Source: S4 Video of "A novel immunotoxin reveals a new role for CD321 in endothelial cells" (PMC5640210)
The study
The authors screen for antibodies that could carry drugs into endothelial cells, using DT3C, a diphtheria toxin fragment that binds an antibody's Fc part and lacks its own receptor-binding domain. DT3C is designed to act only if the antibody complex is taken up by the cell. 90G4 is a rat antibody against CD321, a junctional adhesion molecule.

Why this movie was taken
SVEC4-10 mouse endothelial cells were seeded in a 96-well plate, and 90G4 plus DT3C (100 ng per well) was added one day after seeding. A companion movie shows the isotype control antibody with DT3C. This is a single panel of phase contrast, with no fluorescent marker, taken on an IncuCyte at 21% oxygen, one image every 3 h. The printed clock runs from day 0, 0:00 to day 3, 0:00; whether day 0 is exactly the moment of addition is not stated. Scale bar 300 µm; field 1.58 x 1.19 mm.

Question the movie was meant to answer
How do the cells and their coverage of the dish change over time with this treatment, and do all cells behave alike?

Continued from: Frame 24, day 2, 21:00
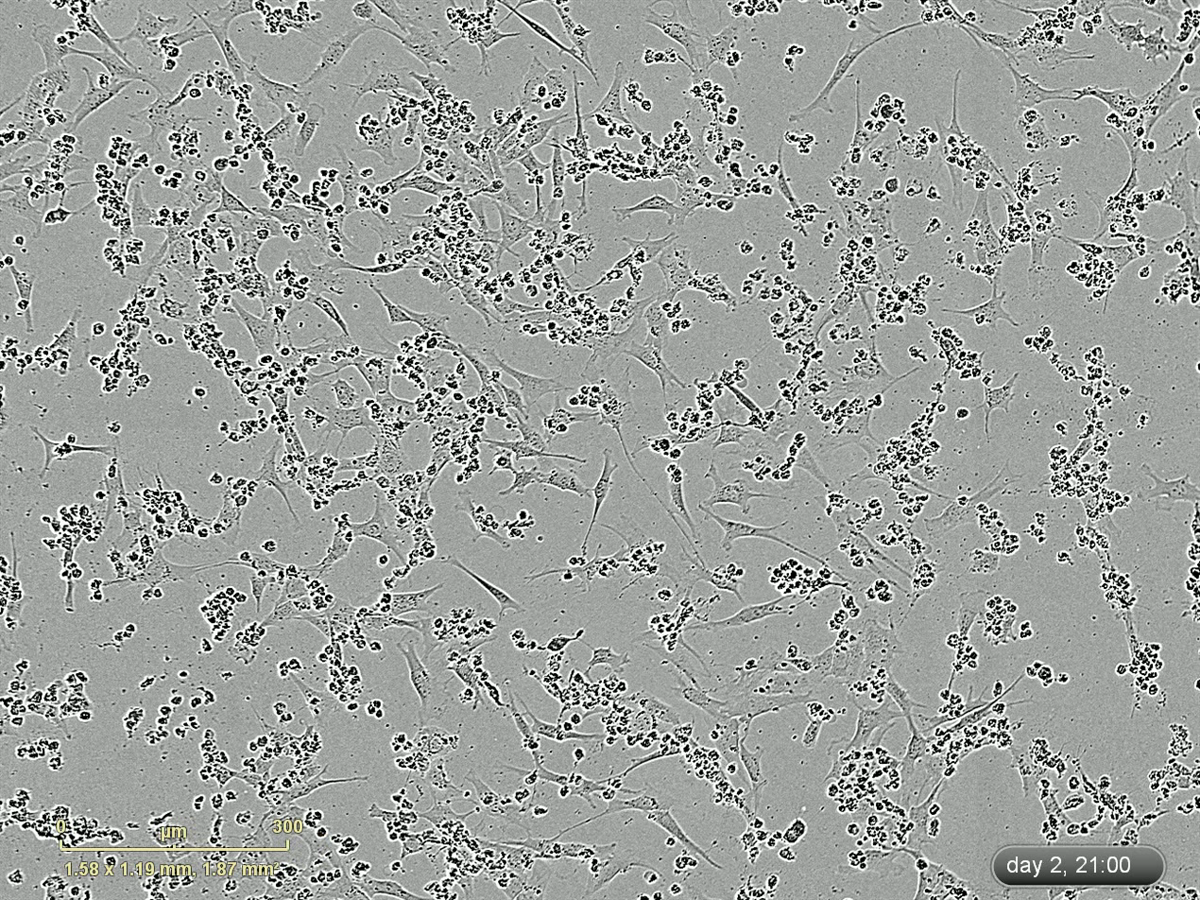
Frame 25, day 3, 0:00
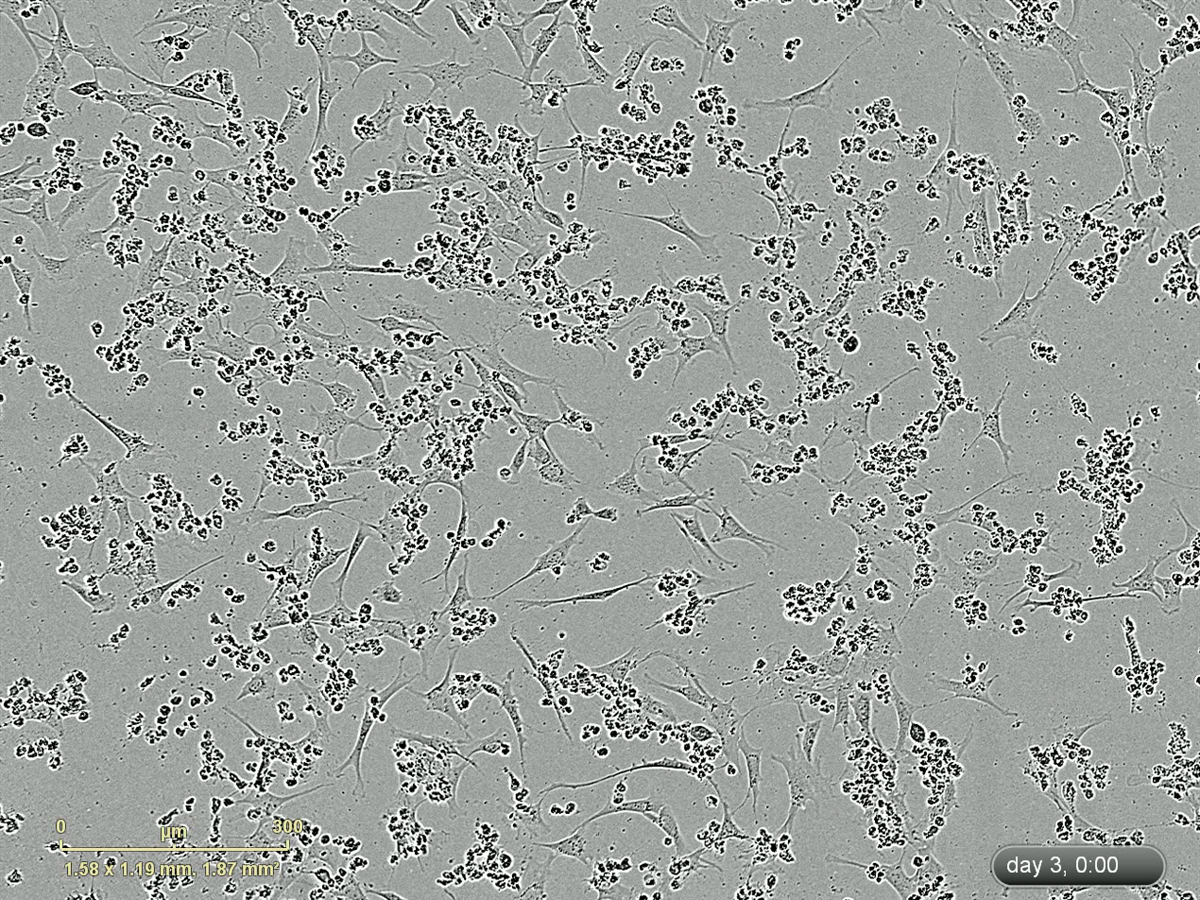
The surviving endothelial cells are now mostly moving as individuals, and they drag and gather dead remnants without rebuilding a sheet. At the lower right, a spread, branched cell carrying refractile fragments occupies formerly bare plastic. Near the left edge, the branched cell in the large gap is probably the one now drawn into a long spindle with debris at its rear. Near the right edge, a beaded strand has drawn into a denser clump.

Remnants have not clearly multiplied since day 2, 12:00, perhaps because the most sensitive cells are already dead, though detachment could hide further loss. A few smooth, refractile oval cells might be entering mitosis or rounding before death.

By the end, the closed monolayer has been largely destroyed, but the response is uneven. The isotype-treated companion sheet is still closed at this clock time, so the loss depends on 90G4 rather than on DT3C exposure, crowding or culture age alone. Delayed death fits DT3C uptake and protein depletion; survivors may have taken up less toxin, tolerate it better or simply die later. Only 90G4 without DT3C would separate toxin delivery from an effect of the antibody itself.

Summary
SVEC4-10 endothelial cells first built a monolayer, then lost most of it. At day 0, 0:00 they formed islands with compact, refractile cores, and about two-thirds of the field was bare. The cores unpacked and the islands merged, probably through adhesion, actin-driven spreading and division, leaving only slits by 18:00 and a closed sheet by day 1, 6:00. Fine particles rose by day 1, 12:00, and by 15:00 scattered cells were breaking into lumpy remnants while neighbours still covered small openings. Death was field-wide by day 2, 0:00, and gaps outpaced repair by 6:00. Remnants stopped clearly increasing after 12:00, but bare area kept growing as survivors narrowed, withdrew and gathered debris. By day 3, 0:00 mostly separate, spindly or branched cells remained; about a quarter to a third of the field was clearly bare and much of the rest held remnants.

This order fits the designed mechanism: DT3C carried in by an antibody is cleaved by furin, and its catalytic domain modifies elongation factor 2 and stops translation [PMC7602748]. Cells would then live on existing proteins until survival and adhesion proteins run down. Uptake, protein synthesis and apoptosis were not measured, so that chain remains inferred.

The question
The movie answers clearly how coverage changes: it rises from islands (day 0, 0:00) to near confluence (day 0, 18:00), stays largely closed until small gaps appear at day 2, 0:00, then falls sharply (day 2, 12:00; day 3, 0:00). The companion isotype movie closes on a similar schedule and stays closed to day 3, 0:00, without the wave of remnants. Crowding, nutrient depletion and DT3C with a non-targeting antibody therefore do not explain the loss. A direct antibody effect is not excluded, since losing CD321 (JAM-A) raises apoptosis in mammary tumour cells [PMC3117883]; 90G4 without DT3C is the missing control.

Cells do not behave alike. At day 2, 0:00 flat cells border dead ones, and at day 3, 0:00 some remain spread and had been moving over preceding frames. In another 90G4–DT3C movie, of sparser cells filmed to day 4, spindly cells are still present and changing at the end, so some survivors may persist. Its starting conditions differ, so resistance against delay remains open here.

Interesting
1. Dark rounded cells and compact pairs became scarce by day 1, 6:00, before obvious death. The isotype sheet also lost about half of its dark cells on reaching confluence, so contact inhibition can explain most of the change; extra loss of division through cyclin depletion is possible but unsupported. A FUCCI cell-cycle reporter with puromycin labelling, compared with the isotype control at matched density, would reveal it.

2. Survivors shifted from polygonal to spindly and branched (day 2, 12:00 to day 3, 0:00). The shape change is clear; its cause is not. Lost contacts, lower toxin delivery or a mesenchymal-like state are possible. Sorting survivors for CD321 level, protein synthesis and VE-cadherin, then regrowing and rechallenging them, would test inherited resistance against chance or delay.

3. Remnants stayed on the dish and gathered into clumps, some apparently dragged by living cells (day 2, 21:00 to day 3, 0:00). This could be sticky debris, traction on shared matrix or attempted engulfment. Gathering is moderately certain, engulfment speculative. Frequent imaging with annexin V and a pH-sensitive debris dye, with and without phosphatidylserine blocking, would distinguish them.

